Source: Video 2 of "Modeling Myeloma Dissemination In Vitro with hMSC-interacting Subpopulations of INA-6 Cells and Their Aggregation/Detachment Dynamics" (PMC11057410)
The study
The authors coculture the human myeloma cell line INA-6 with primary human bone marrow-derived mesenchymal stromal cells (hMSCs, from hip arthroplasty patients without myeloma) and study how the myeloma cells attach to the stromal cells and to each other, grow and survive.

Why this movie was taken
It is one of the example time-lapse recordings used to follow INA-6 cells dividing on a confluent hMSC layer (seeding ratio INA-6:hMSC 4:20 for this set). INA-6 cells were added directly before acquisition began; no drug treatment is described. Single grey panel, apparently brightfield; the hMSCs were stained with PKH26, but no fluorescence is visible in the two frames seen. Images were acquired every 15 min; the printed German date and clock run from 8 March 2022, 19:25 to 9 March, 21:14, about 25.8 h. Scale bar 50 µm. A red arrow is drawn on the image; its meaning is not explained in the caption.

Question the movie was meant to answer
When an INA-6 cell on the hMSC layer divides, where are the two daughter cells afterwards, and does either change position over time?

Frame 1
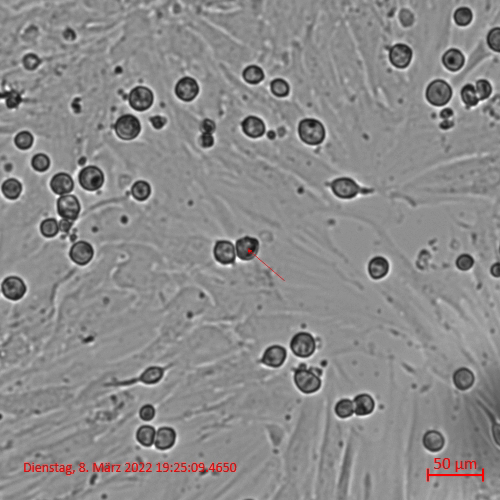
The culture pairs two cell types: a confluent sheet of hMSCs, flat, spread and barely outlined here apart from their long edges and fibre-like streaks, and INA-6 myeloma cells resting on top as compact, refractile spheres. In bone marrow, stromal cells give myeloma cells anchorage and survival signals; INA-6 is known to depend on IL-6, which stromal cells can secrete. A plasma-cell-like tumour cell does not need to spread to grow, but it does have to divide while attached, and cytokinesis then sets two options: both daughters keep their grip on the stroma, or one stays bound to the hMSC while the other touches mainly its sister and may roll or detach. The recording tests which happens.

At this moment the INA-6 cells have only just been added, so contact with the stroma is probably still loose. Most are round and single, with diameters of roughly 15 to 24 µm that probably reflect different cell-cycle stages. A few are in pairs, including the arrow-marked cell and its neighbour; these could be recent sisters or chance contacts. Two cells are tapered with thin processes, suggesting adhesion or polarisation. Small, dark, shrunken bodies are probably dying cells or debris. No cell is unmistakably in cytokinesis.

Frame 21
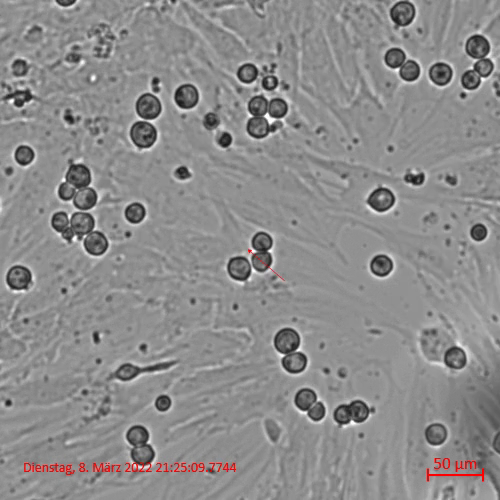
The INA-6 population is dividing on the stroma, and sister cells are staying in contact while changing position around each other. The arrow-marked cell splits by 19:40, so its original neighbour is not its newborn sister and the earlier pair was probably a chance or older contact. At 19:55 the smaller daughter overlaps both its sister and the neighbour, and by 20:10 it lies on its sister's far side, which fits rolling over her; the trio then keeps its arrangement while drifting slightly.

Three other large cells divide by 20:25, supporting the idea that the largest were late in the cycle. Their daughter pairs also swivel, and one joins a neighbouring cell. Probably one daughter grips the hMSC while its sister holds mainly to it, but brightfield does not show the attachment points.

Meanwhile, single cells gather into chains and clusters through drift and contact, so not every touching pair is a sister pair. One tapered cell loses its processes and rounds up, perhaps approaching mitosis. A small cell that a newborn pair has just touched breaks into blebs by 20:55, probably by apoptosis.

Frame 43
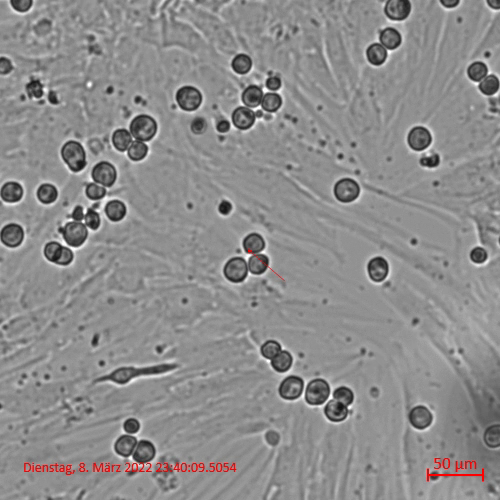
Both cell layers are dividing. In the stroma, an hMSC near the upper edge draws in, shows a metaphase-like plate at 21:55, and is two daughters by 22:10 that flatten again by 22:40. Another hMSC, at the right, divides on almost the same schedule, and the INA-6 cell lying on it travels nearly 40 µm by 22:25. The sheet is therefore still cycling and can carry myeloma cells.

Among the INA-6 cells, the far marked daughter overlaps its sister at 21:55 and then rocks from side to side, making a near-triangle with the older neighbour at 22:55, so repositioning continues hours after cytokinesis. One of two large upper-left cells divides by 21:55; its daughters line up with the neighbour, then pivot until both touch it. A lower-centre cell divides by 22:25, and a cell at the end of the left cluster by 23:25; both daughter pairs then overlap.

One division reverses. The unequal lower-centre sisters born by 19:55 share a single peanut-shaped outline at 21:55 and a smooth oval from 22:10, which stays single as it moves and turns into a chain. They have probably re-fused through an unsevered midbody rather than stacked; late furrow regression is known to make binucleate hepatocytes (PMC11090133). In the left cluster, a small cell collapses into dark, angular remnants, probably apoptosis, while a large cell breaks away.

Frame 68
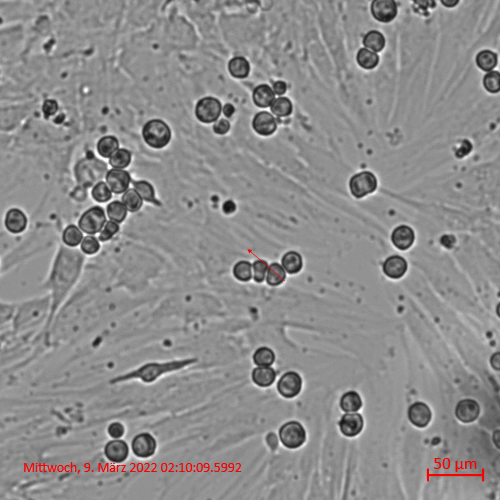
The older neighbour in the marked trio divides by 01:25, leaving four cells in contact. Before that, the first sister pair had opened from the triangle into a line. It pivots again around this division, and by 02:10 all four form a chain. Repositioning therefore continues about six hours after the first split, perhaps helped by shape changes next door.

Elsewhere, the two daughters that had gathered around a large upper-left cell lose contact with it by 01:40 but stay joined. Near the lower centre, the former neighbour rejoins its daughter pair, while the merged sister pair leaves the chain. It remains one smooth body of about 22 µm, close to the diameter expected from the combined volume of the two sisters, so true fusion is more likely than stacking.

The large cell that broke away from the left cluster pinches into two bodies by 00:10 and blebs violently by 00:25, so its division probably ended in apoptosis of at least one daughter; a smooth cell there by 00:55 could be the other or an arrival. Incoming single cells join the left clusters, some with tapered processes, suggesting active adhesion. Beside them, two flat stromal cells draw in by 02:10, probably rounding for mitosis as the earlier hMSCs did.

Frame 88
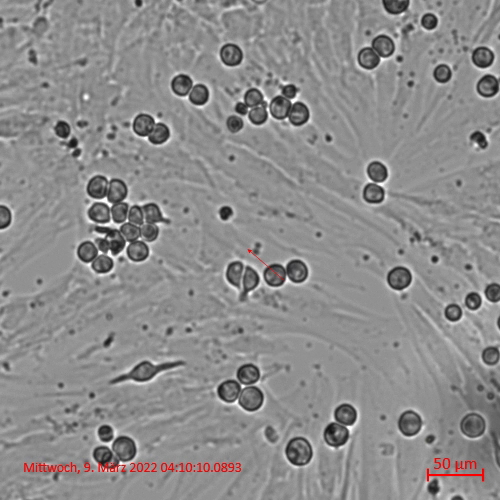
A wave of division runs through both layers. Seven INA-6 cells split between 02:25 and 03:25, including the two large upper-left cells (by 02:40 and 03:25), the squared-off right-hand cell and its lower neighbour, and a cell in the left cluster. Most daughter pairs pivot while touching, but the lower neighbour's two small daughters travel about 100 µm along the stroma and open a gap from 03:40. This weakens the suggestion that sister contact generally outlasts other contacts.

Three stromal cells go through mitosis too. Beside the left cluster one shows a plate at 02:25 and is two daughters by 02:40; a paler neighbour with a similar bar probably divides with it. Below the marked cells, a flat hMSC contracts, is round by 02:55 and is two bodies by 03:25 that flatten again. The INA-6 trio against it is pushed together and rearranged, so hMSC division can move the myeloma cells lying on it.

The marked chain breaks into its two sister pairs by 02:40. One pair becomes teardrop-shaped with tips pointing along the contracting hMSC's strand, so it is probably gripping and being pulled by that cell. The other stays round and turns from stacked to side by side. The left cluster compacts around dark, angular remains, probably from apoptosis.

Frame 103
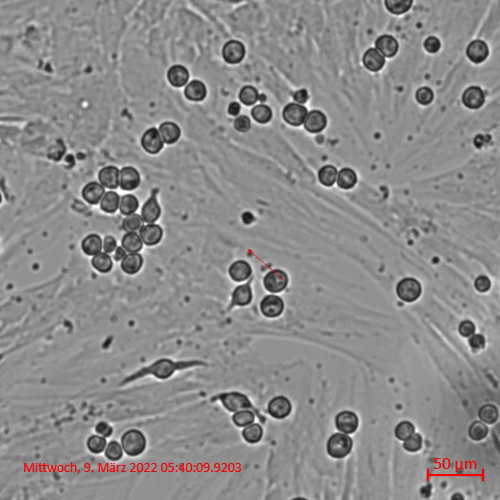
Sister cells now show more directly that one can lie on top of the other. In the upper-left pair, the two outlines overlap deeply at 04:25 and are side by side by 04:55; the right-hand pair drifts along the stroma and overlaps almost completely at 05:25; a younger lower-left pair does so at 05:10. During these overlaps the upper cell is probably held mainly by its sister, so rolling over a stroma-bound sister fits better than both crawling, though brightfield cannot show which cell grips the hMSC.

In the marked group, the round pair makes a quarter turn by 04:40, then largely holds its position. In its tapered partner pair, one cell rounds up while the other keeps thin processes, suggesting unequal adhesion.

The two lower-right single cells and one of the lower-centre trio divide by 04:40. An older trio member becomes tapered, probably by spreading on stroma. At the left edge another hMSC rounds up, shows a plate at 04:55 and has cleaved by 05:10. Among the small right-edge cells, one shrinks and blebs by 05:10, probably apoptosis.

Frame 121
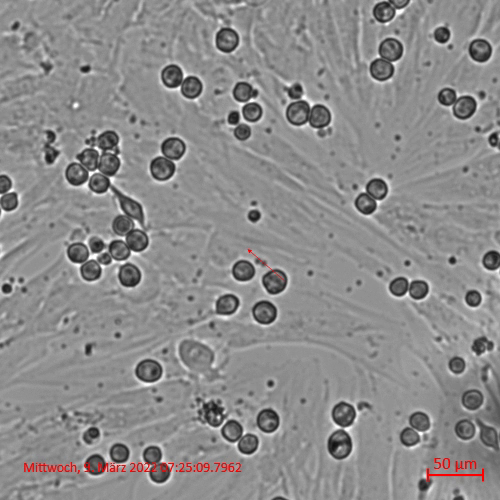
Daughter cells continue to reposition for hours, and contact between sisters proves reversible. The marked round pair opens a gap of about 7 µm by 06:10, and its tapered neighbour draws in its processes and largely rounds up, leaving four separate cells. These sisters therefore outlast their bond without drifting far, probably because each now holds the stroma independently.

Two more large cells, one at the right and one at lower left, split between 06:40 and 07:10; both newborn pairs stay close. Older pairs at upper left, upper right and right of centre keep pivoting while touching. In the left cluster, one cell blebs from 06:55, and a tapered cell stretches between two separating groups, suggesting adhesion at both ends.

The tapered cell of the lower-centre group blebs by 06:10 and is granular fragments by 06:25, probably apoptosis, so its earlier shape need not have been healthy spreading. The long spindle cell, two-ended since the start, swells from 06:55 and is round by 07:10, probably entering mitosis. Beside it a flat stromal cell contracts into a pale oval with a bar across it by 07:25, as the other hMSCs did when dividing.

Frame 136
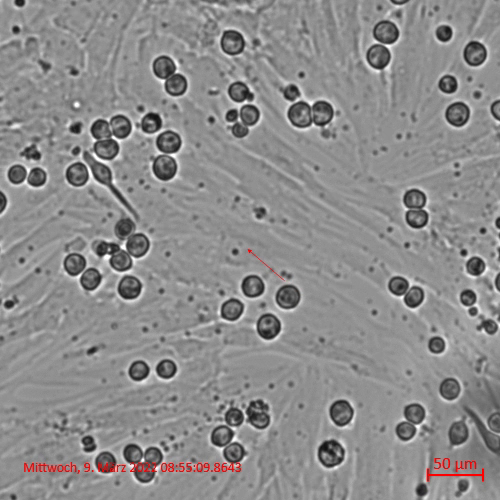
A spindle-shaped cell proves to be a dividing INA-6-like cell. The long two-ended cell that rounded up at 07:10 splits by 07:40 into two compact round daughters, so tapering is compatible with proliferation. These sisters also show that contact is optional: they open a gap of about 7 µm by 08:55, roughly an hour later. The pair right of centre instead stays joined while travelling roughly 40 µm and turning, so pivoting and translation can occur together. In the marked group, all four cells shift the same way yet stay apart, probably carried partly by the stromal layer beneath.

That layer is still renewing itself: the pale oval hMSC beside the spindle is two granular bodies by 07:40, which flatten back into the sheet by 08:10.

In the left cluster, the tapered cell migrates about 40 µm, fastest after 08:10, drawing out a long rear process and passing between a single cell and a trio. It is crawling rather than simply tethered, though its cell type remains uncertain.

Death continues. Another lower-centre cell blebs by 07:55, probably apoptosis. The dark, mottled cell nearby leaves its neighbour; it may be stressed or dying.

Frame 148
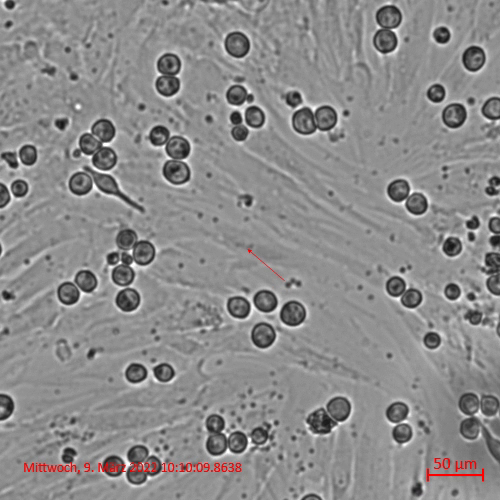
Established sister pairs, rather than new divisions, dominate this interval: no new cytokinesis is evident, and the daughters' bonds hold or fail independently. The pair right of centre makes a partial turn by 09:10 and stays joined, and the upper-left pair also pivots. The small far-left pair instead turns from side by side to stacked by 09:25, then opens a gap of roughly 15 µm. The lower-left sisters keep theirs, probably each anchored to stroma. In the marked group, two cells nearly close their gap around 09:25 but no lasting bond re-forms.

At lower right, three round cells gather around the retreating tip of a spindle cell, one pointing toward it earlier, so that cell may be pulling them together. The top-centre single cell extends tapered processes by 09:55 and is round again by 10:10, suggesting reversible adhesion.

The mottled cell is back against its neighbour by 09:10, blebs, then collapses into an angular remnant, supporting apoptosis. Contact with a living INA-6 cell did not save it.

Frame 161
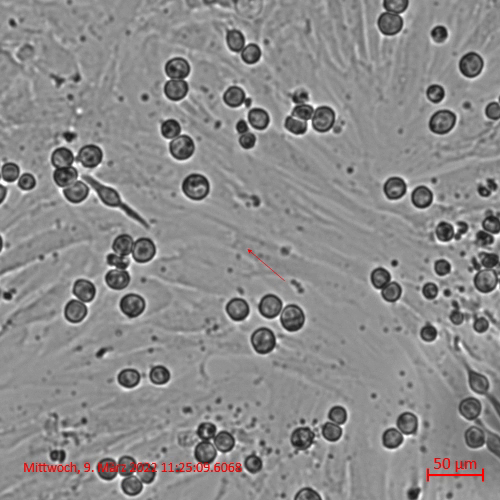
Division resumes, including beside a dead cell: the large INA-6 cell against the apoptotic remnant splits by 10:55, and its daughters turn from side by side to nearly stacked by 11:10, then part from the remnant but not from each other. A dying neighbour therefore does not block cytokinesis.

The top-centre cell also divides by 10:55, so the rounding I read as reversible adhesion was probably mitotic rounding. In the upper-centre pair, one cell has just split by 11:25, its daughters flattened against each other and still beside the undivided partner.

Bonds loosen elsewhere: the travelling pair right of centre opens a gap of about 5 µm, and the lowest cell of the upper-left trio drifts away. In the marked group, two cells come back into contact by 11:25.

At lower right, one round cell becomes pear-shaped by 10:40, then leaves its partners as a two-ended spindle. Round INA-6-like cells can thus probably polarise and crawl, so the left cluster's tapered cell may be INA-6 too.

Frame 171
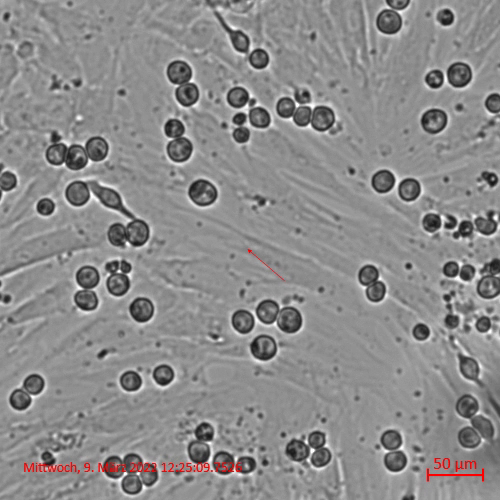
The top-centre sisters, less than two hours after dividing, now behave unequally: one draws out a long process from 11:40 onward and becomes teardrop-shaped, while its sister stays round beside it. Unequal adhesion to the stroma is the likely basis, as only one seems to be gripping and polarising.

The newborn daughters at upper centre round up and by 11:40 swing into a chain with the undivided neighbour. At lower right, two touching cells overlap almost completely at 11:55 and are stacked by 12:25, supporting rolling over a partner. At the left edge a single large cell slips out of view after 11:10 and two smaller, blebbing cells of the same combined volume return at 11:40, so it has probably just divided; these likely sisters overlap deeply at 11:55 and lie side by side by 12:10. The small far-left sisters instead part to about 40 µm.

In the left cluster, the lowest cell leaves its chain yet stays against the tapered cell, whose opposite process shortens and meets another pair by 12:25. It may be linking or pulling cells as well as crawling. That pair leaves the apoptotic remnant, which stays with its other neighbour.

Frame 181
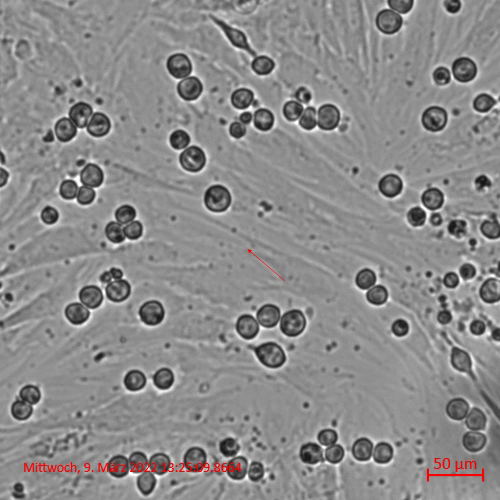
Two INA-6 cells in the left cluster divide almost together, between 12:40 and 12:55, and both newborn pairs stay against an undivided neighbour. In the lower group the flattened daughters round up and pivot by 13:10 into a compact triangle with the older cell; in the upper group one daughter later parts from the larger cell while keeping its sister. The tapered cell vanishes in the same 15 minutes, most simply by withdrawing its processes and becoming that larger round cell, though it could itself have divided. Either way, it is now more likely INA-6, and its links were temporary.

Older pairs follow different courses. The recently overlapping lower-right pair turns from stacked to side by side while travelling about 20 µm. The pair right of centre widens its gap to nearly 20 µm as one cell moves next to another neighbour. In the marked group, the lowest cell becomes pear-shaped from 12:40, probably polarising, while the left cell closes up to its neighbours. The polarised top-centre sister reaches a process to its twin.

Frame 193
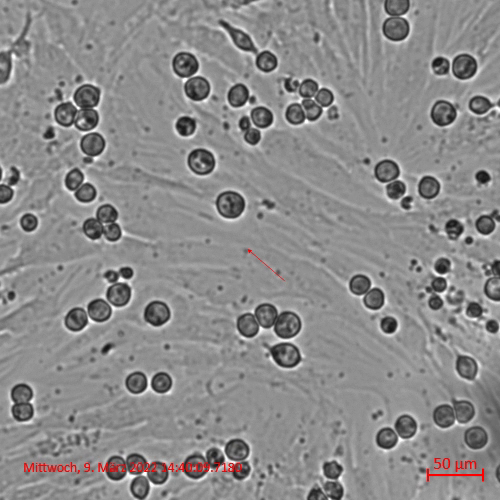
The undivided upper-centre neighbour divides by 13:55. Its daughters overlap almost completely at 14:25 and lie side by side by 14:40, still touching the older sister pair. This again fits one cell rolling over a stroma-bound sister, and here mitosis enlarged the cluster.

In the left cluster, the undivided large cell leaves its two newborn neighbours by 13:40 and travels about 28 µm to another trio; the sisters stay joined. Just below, a touching pair leaves its third partner, pivots through perhaps half a turn and rejoins it by 14:25-14:40, so loss of contact need not be lasting. One cell of the triangle between them probably extends a thin process from 14:25, though a stromal edge could look similar.

The lower-right pair turns while travelling about 27 µm. The nearby spindle withdraws its long process, supporting reversible polarisation. At lower centre, cells become dark and angular by 14:40, probably early apoptosis. The marked trio stays joined beside its polarised partner.

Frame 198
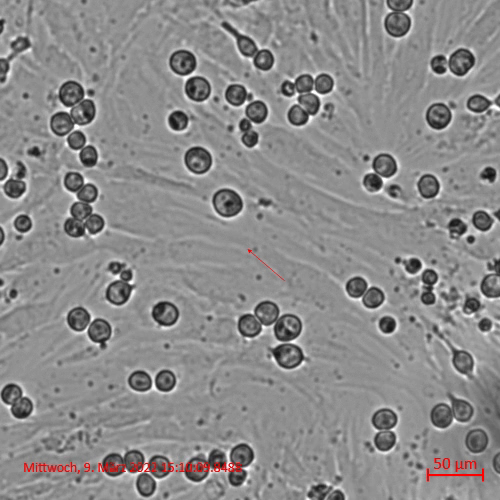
The large INA-6 cell that had migrated to the upper-left trio divides by 14:55, so a cell can change clusters and still complete cytokinesis in its new one. Its daughters begin side by side beneath the trio. By 15:10 they are arranged obliquely, one against the older cells and the other touching mainly its sister: the unequal attachment this recording asks about.

The triangle below moves as a unit, about 6 µm by 14:55 and about 13 µm in the next 15 minutes, and joins the neighbouring pair into a group of five. The thin line beside it keeps its far end fixed as the cells move away, so it is more likely a stromal edge than the process I proposed, though a trailing tether is possible.

Bonds also fail selectively: the three-cell chain releases a pair, which pivots together, while the third cell stays with apoptotic remnants. The lower-right pair turns until stacked. The angular lower-centre cells fragment by 14:55, supporting apoptosis.

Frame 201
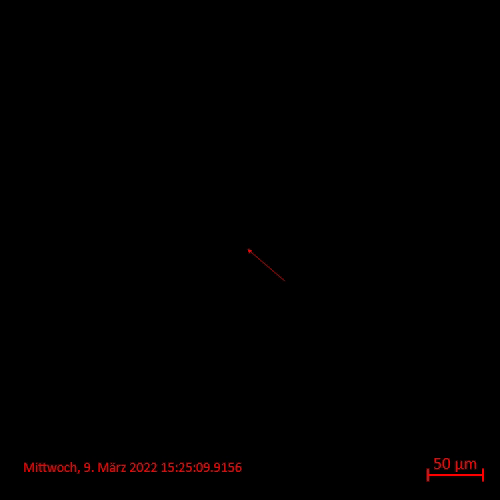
The state of the INA-6 cells and stroma is unknown at 15:25, because this frame carries no transmitted-light image, only the overlaid clock, arrow and scale bar. The blank is most likely a missed exposure or lamp failure. It is not evidence that cells died, detached or left, since the stromal sheet is missing as well and a living layer could not clear so completely in 15 minutes.

The last visible arrangement therefore stands: the newborn daughters lie obliquely beneath the upper-left trio, with the group of five just below them. The loss matters because these sisters can pivot or overlap within one 15-minute step, so a brief roll over a partner could pass unseen here. A division would probably still be recognisable afterwards as a fresh pair of smaller cells, but its timing would be less certain.

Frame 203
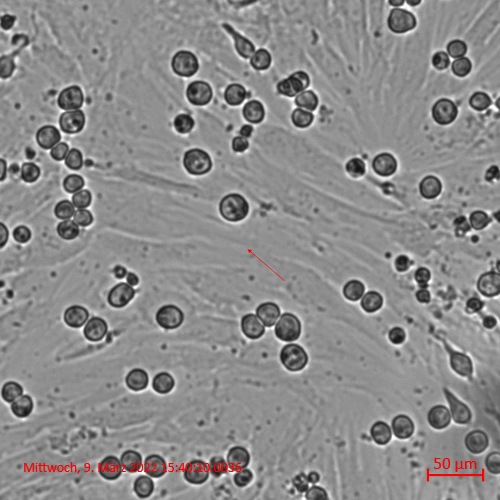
The INA-6 cells and stroma are still in place at 15:40, so the blank frame was an imaging gap, not cell loss. A division was completed across it: the large upper-right cell beside a dark, probably dying neighbour is now two small round sisters, touching each other and that neighbour.

The newborn sisters beneath the upper-left trio still touch: one also rests on the lowest trio cell, while the other contacts only its sister among the INA-6 cells. This unequal arrangement is therefore present both 15 and 45 minutes after the division was first seen. It fits one daughter being held mainly by its twin, but brightfield cannot exclude that both grip the hMSC. The group of five below remains together, about 4 µm from the outer sister; if it closes that gap, a bridge between the clusters could form.

At upper centre, two of the four grouped cells overlap strongly again, one with a pointed end, so rolling over or squeezing past partners probably continues. The teardrop-shaped top-centre sister still touches its round twin nearly five hours after division, its process now pointing away, consistent with one-sided stromal adhesion. Any brief pivot around 15:25 went unseen.

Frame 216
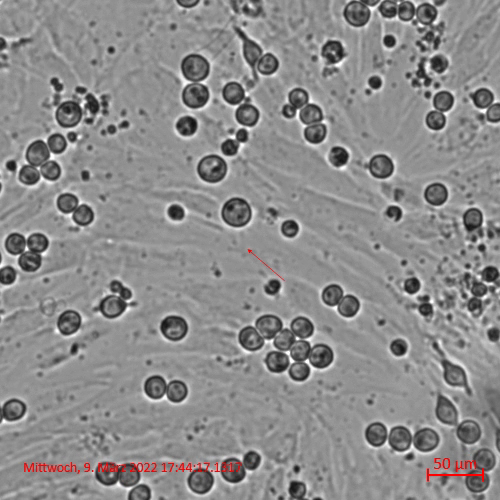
Division and death run side by side, sometimes in the same cells. In the upper-right sister pair newly present at 15:40, one sister blebs by 16:25 and both are fragments by 16:40, about an hour after birth, probably by apoptosis. A top-edge cell meanwhile divides by 15:55, and the large upper-right cell below probably during the clock jump.

In the marked group, now at lower centre, the two cells born when the arrow-marked cell split at 19:40 both divide by 16:10, about 20.5 h later and together, though they had lost contact with each other early that morning. One newborn pair turns from side by side to oblique; the other overlaps strongly by 16:40, fitting one sister rolling over the other. Two further cells have joined by 17:44, probably arrivals. The jump from 16:40 also brings new single cells and scattered debris, so the medium was probably disturbed, while most large and tapered cells held position, consistent with anchorage.

At right, another hMSC rounds up and is two pale bodies at 16:10. At upper left, the top trio cell blebs by 15:55 and fragments. The outer newborn sister below lies about 8 µm from its twin by 17:44, both against the older cell, so its twin-only contact was temporary. The group of five splits by 16:25.

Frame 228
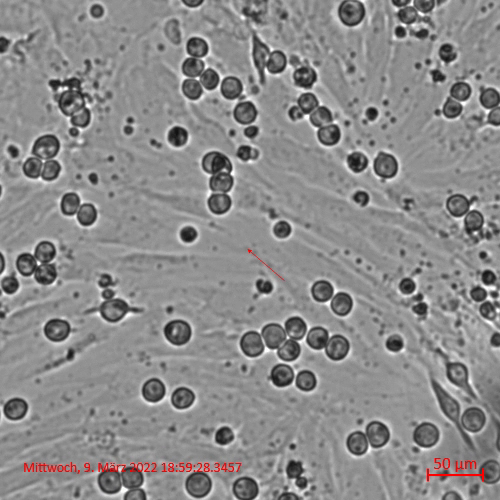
Four of the largest INA-6 cells divide in 75 minutes, and they are two pairs of sisters from the night's wave of divisions. Near the arrow tip are the daughters of the large cell that split by 03:25: one splits by 17:59 and its daughters stack; the other, about 40 µm away, enters division by 18:29, its daughters overlap almost completely at 18:44, still partly at 18:59, and now touch the stacked pair. At upper centre are the daughters of the cell that split by 02:40: one divides from 18:14 and its partner by 18:59, leaving four cells in contact. Each family thus cycles in roughly 14.5-16.5 h, with sisters within about 45 minutes of each other even when no longer touching. The overlap again fits one sister lying on the other, though brightfield cannot show which grips the hMSC.

Older contacts are exchanged. At upper left, a small cell, possibly one of the earlier sisters, briefly bridges two groups around 18:14-18:29, then stays with the upper cell, so neighbour contact is transferable. The eight-cell cluster sheds a pair, and the lower-right trio splits into a pivoting pair and a single cell. The bipolar cell at left and a lower-right spindle lengthen their processes, probably by stromal adhesion.

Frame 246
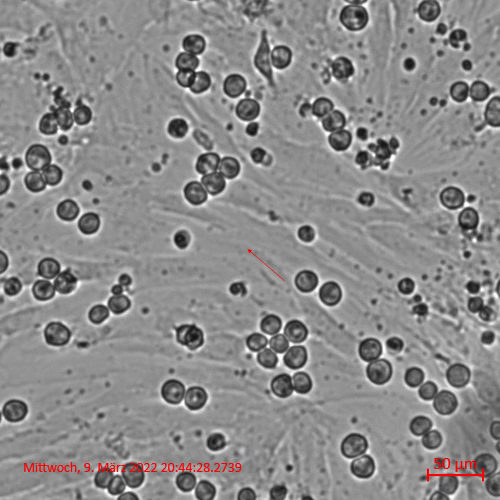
Tapered INA-6 cells again let go, round up and divide, as the long spindle did that morning. The bipolar cell at left draws in both processes by 19:14 and is two daughters by 19:44, which stay close. At lower right, one spindle is round by 20:14 and has split by 20:29, and the other is round by 20:44. The process lengthening I noted earlier was therefore temporary; retraction probably reflects mitotic loosening of adhesion.

Near the arrow, the overlapping sisters slide apart to lie side by side by 19:29, and all four cells remain joined. This supports one sister having lain on the other and then gained its own place on the stroma.

In the lower-centre cluster, the two remaining large cells, the marked group's second sister pair, both divide by 19:29, about 18 h after their birth, making a six-cell rosette while the pair shed earlier moves away. A round lower-right cell also divides, and another splits beside the upper-left remnants by 20:44. The large upper-right cell fragments by 20:29, probably by apoptosis. A large lower-left cell becomes two overlapping, spiky outlines by 20:44: it is dividing, but either blebbing through cytokinesis or dying in it.

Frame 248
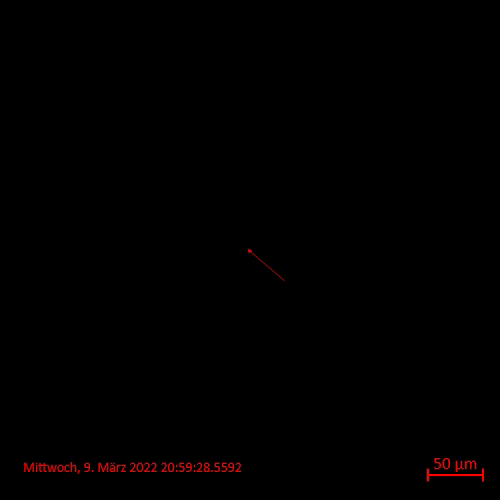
The INA-6 cells and stroma cannot be read at 20:59, because this frame again carries no transmitted-light image. The earlier blank at 15:25 was followed by the same culture 15 minutes later, so another imaging gap is far likelier than sudden death or detachment of both cell layers.

The last known state, at 20:44, therefore stands: four INA-6 cells joined near the arrow tip, the six-cell rosette at lower centre with its former partner pair just below, and newborn daughters still touching beside the upper-left remnants. Three outcomes were open and stay untested here: whether those newborn sisters pivot or overlap, whether the second lower-right spindle, already round, goes on to divide, and whether the spiky pair at lower left recovers or fragments. A roll between sisters can finish within the missed half hour, whereas a division or a completed death should still be recognisable afterwards.

